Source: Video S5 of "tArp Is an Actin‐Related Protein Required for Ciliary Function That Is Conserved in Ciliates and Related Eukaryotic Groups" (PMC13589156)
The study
The authors ask which organisms have tArp, where it sits in the Tetrahymena cell, and what happens to ciliary movement when its gene is removed.

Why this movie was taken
It is a comparison strain, filmed like the wild-type (B2086), tARP knockout and DYH6 knockout cells. OAD1 C11 is a temperature-sensitive mutant affecting the outer arm dyneins, motors of the cilium; it was cultured at 30°C, below its restrictive temperature of 38°C. Transmitted-light greyscale high-speed video, one panel, with no fluorescent marker; the methods give a 20× objective. Recorded at 2,000 frames per second; 201 frames would cover about 0.1 s if none were skipped. No clock or scale bar is shown.

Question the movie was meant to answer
How do the somatic cilia of this strain move, in beat rate and effective stroke angle?

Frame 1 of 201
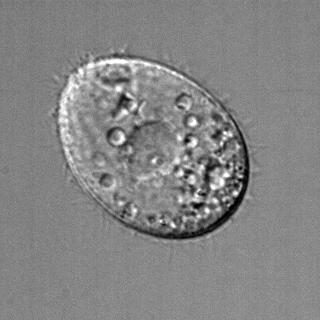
This is a single Tetrahymena, an ovoid ciliate that swims by beating rows of somatic cilia anchored to basal bodies in its cortex. Inside each cilium, dynein motors slide neighbouring microtubule doublets, and the axoneme converts that sliding into bending: a fast effective stroke pushes water toward the rear, then a recovery stroke brings the cilium back close to the surface. From other work, outer arm dyneins chiefly set beat frequency and power, while inner arms shape the bend. OAD1 C11, the probable strain here, loses outer arms at 38°C; at 30°C they should be largely retained, so its beat rate and stroke angle are a reference for the tARP and DYH6 knockouts.

The cell looks intact, with a smooth, continuous cortex. The smooth round central region is probably the macronucleus, and the refractile vesicles around it are probably food vacuoles, with granules crowding the likely posterior half. Folded structures near the opposite end suggest the oral apparatus, making that end anterior. Fine cilia project around much of the margin, most clearly at the anterior end and the posterior flank, so the cell has assembled cilia. They stand at differing angles, which fits different beat phases, but one frame cannot show whether they are moving.

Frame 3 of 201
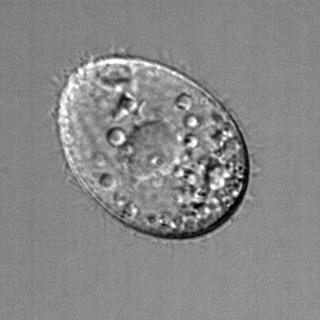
The cilia are probably in mid-beat. Over about 1 ms, if no frames were skipped, the fringe changes slightly while the cell body, vesicles and nuclear region stay in place. Along the posterior flank, some fine projecting cilia look shorter or differently angled, and on the opposite flank a thin cilium now seems to lie closer to the cortex. Because the cortex itself does not shift, these changes would come from bending of the cilia rather than from the cell carrying them along. They are faint, however, and some could be cilia leaving the focal plane.

Small changes are expected on this timescale: *Tetrahymena* cilia typically beat at tens of hertz, so 1 ms is only a few percent of a cycle. Dynein-driven sliding would have advanced each bend only slightly, too little to tell effective from recovery strokes or to measure the beat rate. The still body suggests the cell is confined, probably between glass surfaces, so ciliary thrust does not move it visibly.

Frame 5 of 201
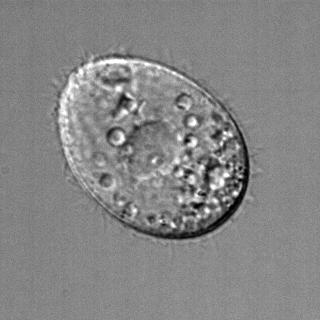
The cilia probably advance by another small step of their beat over this further 1 ms or so, again assuming no skipped frames. At the anterior margin and along the posterior flank, a few fine projections differ slightly in angle or distinctness, while most keep nearly the same posture. These differences are close to the frame-to-frame flicker, so they do not yet show a stroke direction or a coordinated wave.

The stationary body is more informative. From other work, a freely swimming *Tetrahymena* covers several hundred micrometres per second, which would be roughly 1% of its length per millisecond, yet the cortex, oral region and vesicles have not visibly shifted since the start. This strengthens the earlier guess that the cell is held, though weak or unproductive beating could contribute. The vesicles also keep their places around the likely macronucleus, as expected, because cytoplasmic transport is far slower than dynein-driven ciliary bending.

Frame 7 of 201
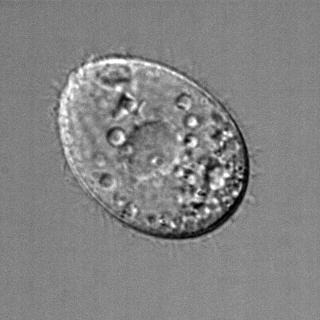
The cilia along both flanks are probably already in the rearward, effective part of their beat. Over this further 1 ms the step is tiny, but it adds to the earlier ones. About 3 ms after the start, the outer parts of the cilia behind the anterior end have moved toward the rear by roughly 10° of tilt, on the oral-side flank and on the flank opposite the mouth alike, while the cortex stays put. A shared rearward direction on both flanks is what dynein-driven effective strokes would give, and focus changes alone would not.

Beside the oral end the cilia behave differently. Several fine projections look slightly shorter and lie lower, with the middle frame roughly intermediate, and they show no net rearward movement. They could be bending toward the surface, tilting out of focus, or at another phase. The steps are still too short to show a whole stroke. The cell body and its vesicles hold position.

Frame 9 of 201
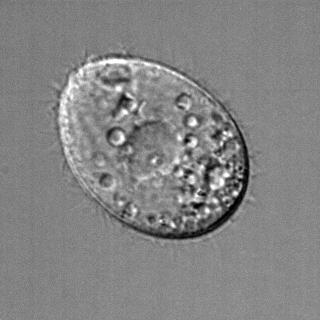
The flank cilia probably keep tilting toward the rear by small steps, while cilia beside the oral apparatus change posture without a shared direction. On both flanks the outer parts of the cilia move rearward by a few degrees more in this 1 ms, continuing the same slow effective-stroke swing. Beside the oral end, a fine projection that lay low against the cortex now stands out more steeply. This weakens my earlier reading of a steady bend toward the surface there: either different cilia are coming into focus in turn, or that movement has reversed. At the posterior pole, the faint projections become harder to see, as they would if those cilia tilted out of the focal plane or bent toward the cortex.

Neighbouring regions are therefore not all at the same phase, as expected when adjacent cilia beat slightly out of step, but 4 ms is too short to trace a wave or a beat rate. The oral region, vesicles and macronucleus hold position.

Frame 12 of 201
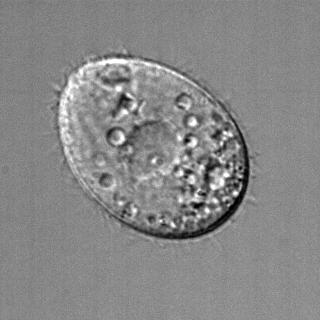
The flank cilia continue their rearward swing, while cilia beside the oral apparatus keep changing by small, unordered amounts. Over this 1.5 ms the cilia on both flanks tilt a further few degrees toward the rear. One on the flank opposite the mouth can be seen approaching upright from a slight forward lean, with its base fixed, as expected of a fairly straight cilium in its effective stroke.

Beside the mouth, the projection that stood steeply now lies low and curved against the cortex; most of that drop comes in the first 0.5 ms and then it holds. Rising and falling within about 2 ms is too quick for one cilium completing a beat at tens of hertz. More likely, neighbouring cilia at different phases pass through focus in turn, so the steeper posture in my last note should not be read as a reversal of one cilium's bend. The oral region, vesicles and macronucleus hold position.

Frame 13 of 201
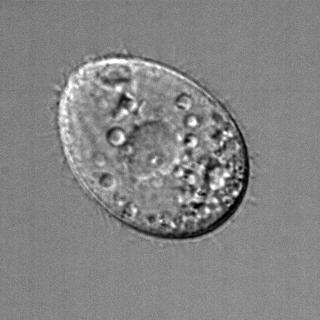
The cell shows no distinct ciliary stroke over this single step, about 0.5 ms if no frames were skipped. The anterior cilia beside the oral apparatus and the projections along the posterior flank keep nearly the same angles. Their slight differences in sharpness are no larger than the flicker, which also alters the contrast of the granules and of the small bright spot over the likely macronucleus without moving them.

This is what a beat of tens of hertz would allow, since dynein-driven sliding would advance a cilium by only 1–2% of its cycle in that time. A cilium in the slower part of its beat could therefore look still, and so could a briefly paused one, so this step says nothing about outer-arm dynein output. The oral region, vesicles and cortex also hold position, so the cell remains effectively stationary.

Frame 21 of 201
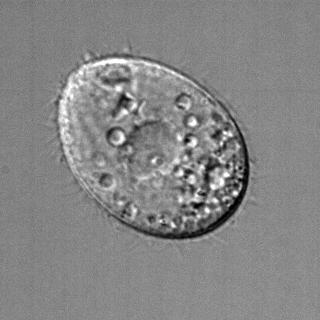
The cilia are sweeping rearward along both flanks, and one effective stroke can now be followed in part. Over this 4 ms a cilium on the flank opposite the mouth goes from upright to leaning roughly 35° toward the rear, pivoting about a fixed base and staying nearly straight. Its neighbours, and fine cilia on the oral-side flank, tilt the same way by smaller amounts. A straight cilium swinging rearward about its base is the form known for the *Tetrahymena* effective stroke (PMC6208767), so dynein-driven sliding is probably producing that stroke here.

Beside the oral apparatus the picture differs. A short tuft rises from the cortex and a neighbouring projection comes to stand taller, with intermediate postures between. These cilia are at another phase or are tilting into focus. A swing of about 8° per millisecond is active beating, but it covers only part of the arc, so neither the full stroke angle nor the beat rate follows yet. The cell body stays still.

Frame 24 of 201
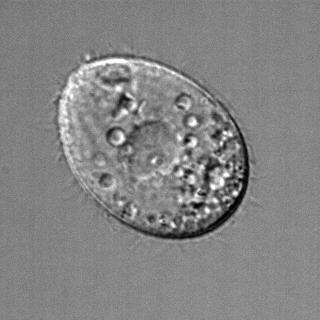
The flank cilia keep sweeping toward the rear, while those beside the oral apparatus move on to another part of their bend. Over this 1.5 ms cilia on the flank opposite the mouth tilt a further several degrees rearward. Beside the mouth, the projection that had come to stand tall fades, and only faint, low traces remain along that stretch of cortex. The neighbouring tuft also loses its upper part, while a small bright point stays at its base. Because the loss builds over successive frames, it is unlikely to be flicker alone. Dynein-driven bending toward the cortex or out of the focal plane would explain it, but the fading cilium cannot be assigned to an effective or a recovery stroke.

Around the posterior pole, fine cilia remain extended, and one on the granule-rich side looks slightly longer and clearer. This fits cilia at different phases, without showing a travelling wave. The oral region, vesicles and macronucleus hold position, so the change is confined to the cilia.

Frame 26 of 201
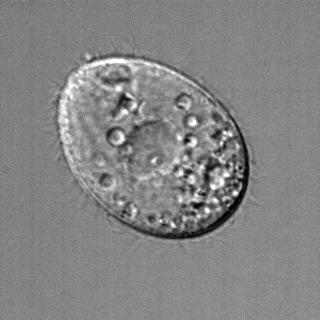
The cilia continue bending out of step along the margin, again by small amounts over about 1 ms. On the flank opposite the mouth and the middle of the oral-side flank they tilt a few more degrees toward the rear, carrying on the same effective-stroke direction, while those nearer the posterior on the oral side do not move measurably. Fine, short projections become a little easier to see along the anterior cortex beside the oral apparatus, where only low traces had remained, and several cilia farther back on that flank become fainter. Opposite changes in neighbouring regions are hard to explain by a uniform change in contrast and fit cilia at different phases entering and leaving the focal plane.

The reappearing anterior projections cannot be matched to the one that faded earlier, so they do not show that a cilium has completed a recovery stroke. The oral region, vesicles and macronucleus hold position. The interval is too short for beat rate or stroke angle.

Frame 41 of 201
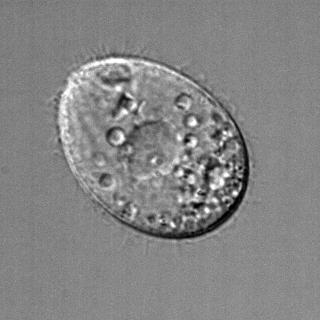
The cilia along the anterior oral-side cortex rise into an extended posture and sweep toward the rear, and one cilium elsewhere can be followed through the first half of its effective stroke. Over this 7.5 ms, low traces beside the mouth give way to a row of slender cilia at a spread of angles. Meanwhile, near the posterior end of the flank opposite the mouth, a long straight cilium swings from leaning forward to just past upright about a fixed base, roughly 45° at about 6° per millisecond. Cilia beside the mouth and along the rest of that flank move the same way. A shared rearward swing of straight cilia is what effective strokes driven by dynein sliding should look like.

The bright point at the tuft's base has gone, so it was probably a bent or end-on cilium, not a fixed cortical structure. The posterior oral-side cilia are the exception: they show almost no net movement, so they are at another phase. The cell body remains still.

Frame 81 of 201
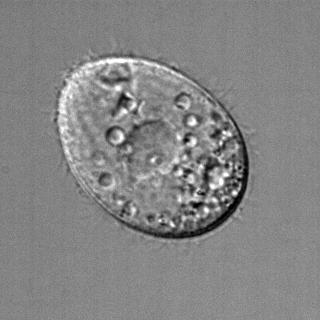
The cell drives effective strokes around most of its margin, with different regions at different phases. Over this 20 ms cilia on both flanks keep sweeping rearward. The cilium near the posterior of the flank opposite the mouth, just past upright before, goes on to lean about 45° toward the rear within 10 ms and is then lost near the cortex. Together with its earlier forward lean, that makes an effective stroke of roughly 90° in about 17 ms. On the same flank some bent traces slide slowly forward close to the surface, as expected of recovery strokes.

The row that stood upright beside the mouth has mostly broken up into shorter, tilted projections, with one or two tall cilia left. Farther back on that flank, long cilia that were faint now stand out. They first lean forward and then rise toward upright by the end, so these neighbours are starting a stroke as others finish.

The cortex and vesicles have drifted together by less than half a percent of cell length since the start, so the cell is probably confined.

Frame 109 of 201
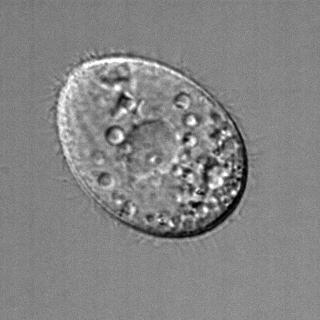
The cell keeps its cilia beating around the whole margin, and a beat now repeats at one place. On the flank opposite the mouth, a cilium tilts up from a forward lean and stands upright at the end of this 14 ms interval. A cilium at the same site was upright about 48 ms earlier, so if it is the same one the cycle is near 50 ms, or about 20 Hz. That is within the 21 ± 9 Hz reported for single cilia on trapped *Tetrahymena* (PMC12517402).

The tall cilia beside the oral apparatus give way to a low, dense fringe, while cilia around the anterior tip and on the opposite flank stand out more clearly. At the posterior pole a fan of long, fine projections reappears. Cilia that vanish and return at full length were bent or out of focus, not lost.

The cortex, vesicles and macronucleus drift toward the anterior by about 0.4% of cell length, faster than before but far slower than swimming, as weak thrust on a confined cell or passive drift could give.

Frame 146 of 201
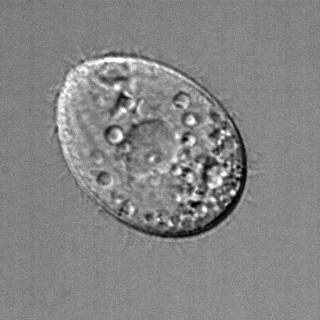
The cell is still driving effective strokes, with cilia on both flanks sweeping rearward throughout this 18 ms and the ciliary coat intact. The cilium opposite the mouth that stood upright goes on to lean toward the rear within 5 ms, as its predecessor at that site did one cycle earlier. At the anterior tip beside the oral apparatus, the low fringe has given way to a few longer, forward-leaning cilia, ready for another effective stroke, while those on the flank opposite the mouth now look shorter. Near the posterior end of the oral-side flank, long cilia still point out, but the fan at the posterior pole has become fainter. Regions are therefore at different phases, with some cilia also tilting through focus.

The oral structures, vesicles and macronucleus have moved together toward the anterior by about 0.4% of the cell's length. The direction fits net thrust from rearward strokes, but passive drift could also explain it. A free cell at the reported 350–500 µm/s (PMC8531007) would have covered more than a tenth of its length, so this one is held loosely.

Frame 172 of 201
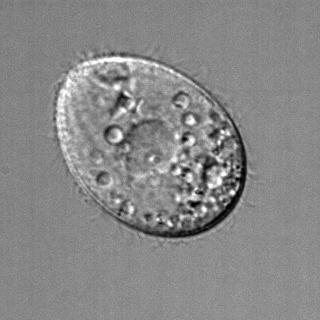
The cell keeps its cilia beating out of step: posterior cilia that had long stood extended are now bent, while the anterior fringe has filled in and is sweeping rearward. Over this 13 ms, the straight cilia near the posterior end of the oral-side flank become shorter and more curved, and those at the posterior pole lie lower, as cilia would when an effective stroke ends and a recovery stroke begins. Cilia beside the mouth and just beyond the anterior tip keep moving toward the rear, so they are in the opposite half of the cycle. More short cilia show beside the oral apparatus. At the anterior tip, a dark trace hugging the cortex fades over the last few milliseconds and a fainter one stands slightly off it, probably cilia lifting or changing focus.

The outline there also looks more angular and the beaded cortex beneath clearer. A slight cell tilt, local cortical flexing or overlapping cilia could explain this. The vesicles and macronucleus advance by only about 0.2% of cell length, so the cell still makes little headway.

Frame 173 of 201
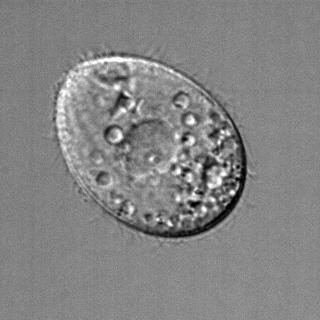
The cell shows no distinct ciliary stroke over this single step, about 0.5 ms if no frames were skipped. The short cilia along the cortex beside the oral apparatus look slightly sharper but keep much the same angles, and the bent cilia near the posterior end of the oral-side flank and at the posterior pole hold their postures. Differences this small are within the flicker, as expected when dynein-driven sliding has had time to advance a beat of tens of hertz by only 1–2% of a cycle.

At the anterior tip, the outline looks a little less sharply angled, while the beaded cortex beneath stays visible. So brief a softening more likely reflects contrast or overlapping cilia than the cortex flexing, but one step cannot decide. The oral structures, vesicles and macronucleus hold position, so the cell makes no visible headway, and the step adds nothing on beat rate or stroke angle.

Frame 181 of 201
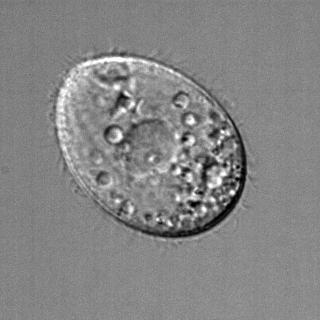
The cilia are in different halves of their beat along the margin, and the clearest change is at the anterior tip, where cilia separate from the cortex. Over this 4 ms the crowded short fringe beside the oral apparatus opens out: a few fine cilia come to lean forward off the tip. A bright cilium over the mouth rises from a slight forward lean to upright, moving rearward as an effective stroke should. On the middle of the flank opposite the mouth, by contrast, low traces slide toward the anterior close to the surface, the direction and position expected of recovery strokes. The slender cilia on the oral-side flank look lower and fainter.

As the tip cilia lift away, the angular outline becomes rounder while the oral structures beneath it stay fixed. The angular look was therefore probably cilia lying against the surface, not the cortex flexing or the cell tilting. Cilia at the posterior pole look somewhat shorter, but only slightly beyond the flicker. The vesicles and macronucleus hold position.

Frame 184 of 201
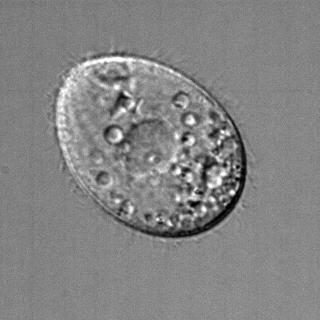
The cilia around the anterior end advance by another small step, with the effective and recovery halves of the beat visible in different places. Over this 1.5 ms, the upright cilium over the mouth becomes slightly clearer and starts to tip rearward, and cilia on the oral-side flank move rearward too. The cilia leaning forward off the tip look a little shorter and fainter. Just beyond the tip, on the flank opposite the mouth, a short dotted trace strengthens close to the cortex, probably cilia lying low or seen partly end-on. Farther along that flank, low traces continue to move slowly forward, as cilia in recovery would.

Each step is only a few degrees, and tilting through focus contributes, but the two directions persist from the last few milliseconds, so they are not flicker. The oral structures, vesicles and macronucleus stay in place, so the cell makes no visible headway.

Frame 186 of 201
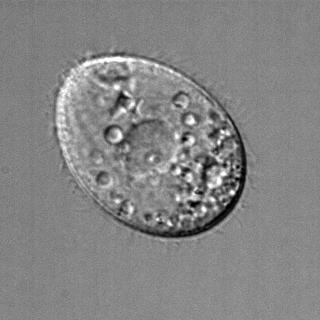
The cilium over the mouth is coming to the end of an effective stroke. Over this 1 ms, having risen from a forward lean to upright over the previous 6 ms or so, it leans toward the rear and shortens against the cortex. Between it and the tip, a short projection emerges from the cortex where little was visible before. One cilium going down as its anterior neighbour comes up fits adjacent cilia at different beat phases, each bent by its own dyneins, although tilting through focus could help produce the exchange. Two cilia are too few to show a metachronal wave passing along the row.

The dotted trace beyond the tip persists close to the cortex, and low traces farther along the flank opposite the mouth still move forward, as in recovery. A faint curved cilium near the posterior pole looks slightly clearer, barely beyond the flicker. The oral structures, vesicles and macronucleus stay in place.

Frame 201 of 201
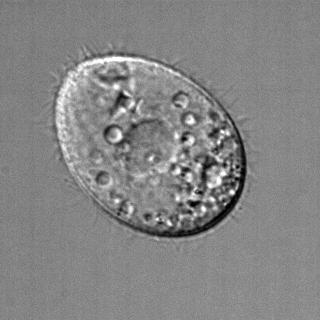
The cilia at the anterior end are brought forward and raised, while those farther back are in their effective stroke. Over this 7.5 ms, cilia beside the mouth and on the front and middle of the flank opposite it move toward the anterior. Those at the tip stay short until the last 1.5 ms or so, then stand tall, many leaning forward, as cilia would on finishing recovery and before the next effective stroke. Beyond the tip, slender cilia project where the dotted trace lay, supporting the reading of that trace as low or end-on cilia. On the posterior parts of both flanks, longer cilia become clear and sweep rearward. The curved cilium near the posterior pole gives way to shorter, straighter projections.

The body has advanced only about 1.5% of its length in the whole 0.1 s, as a confined cell would. About two beats have passed, with the pattern repeating roughly every 50 ms, and effective strokes have covered around 90–100° in this plane. Any outer-arm effect still needs comparison with wild type.

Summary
Tetrahymena moves by bending rows of cortical cilia, whose dyneins slide axonemal microtubule doublets. This intact cell beats its cilia for the whole 0.1 s; a lamp ripple every 20 frames fits 2,000 frames per second without skips. From the first milliseconds, cilia on both flanks sweep away from the oral end, the effective-stroke direction. Single cilia can be followed: one goes from upright to leaning rearward by frame 21, another from forward lean (frame 26) past upright (41) to about 45° rearward by frame 61. Bent traces slide forward close to the cortex between sweeps, as in recovery strokes. Near frame 110 a cilium stands upright where one stood at frame 13. By frame 201, anterior cilia are raised forward while posterior ones sweep rearward, so regions beat out of step.

The body drifts toward the anterior by about 1.5% of its length. Free swimming (350–500 µm/s, PMC8531007) would cover most of a cell length, so the cell is probably confined.

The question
Largely yes, for this one cell. The beat pattern repeats at about 98 frames (middle half of sites 96–112), or 49 ms: roughly 20 Hz, from only two cycles. Effective strokes take about 20 ms and span around 100° in this plane; estimates run from about 70 to 130° depending on how the cilium is traced, because some bases lie hidden and strokes leave the plane. In the wild-type clip, where fewer sites repeat, the cycle is nearer 28 ms (about 35 Hz) and strokes swing faster through a similar angle. A slower beat with preserved angle is what weak outer arms could give, but one cell per strain and unknown filming temperature leave the cause open.

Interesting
1. The slow outward trace in the posterior kymograph is probably a cilium sweeping rearward across an oblique line, lasting about 20 ms like other effective strokes. Moderate confidence. A recording with several beats would confirm it.

2. The forward drift is uneven: fastest between about frames 75 and 150, then slower. Its direction fits net thrust from rearward strokes, but fluid or stage drift could add. Tracking the body beside tracer beads, and immobilised-cilia controls, would test it.

3. At the anterior tip, cilia lie against the cortex near frame 172 and stand tall and forward by frame 201, after moving forward. This is probably recovery ending before an effective stroke, perhaps with oral cilia contributing. Moderate confidence. Higher magnification at several focal planes, with labelled oral structures, would tell.

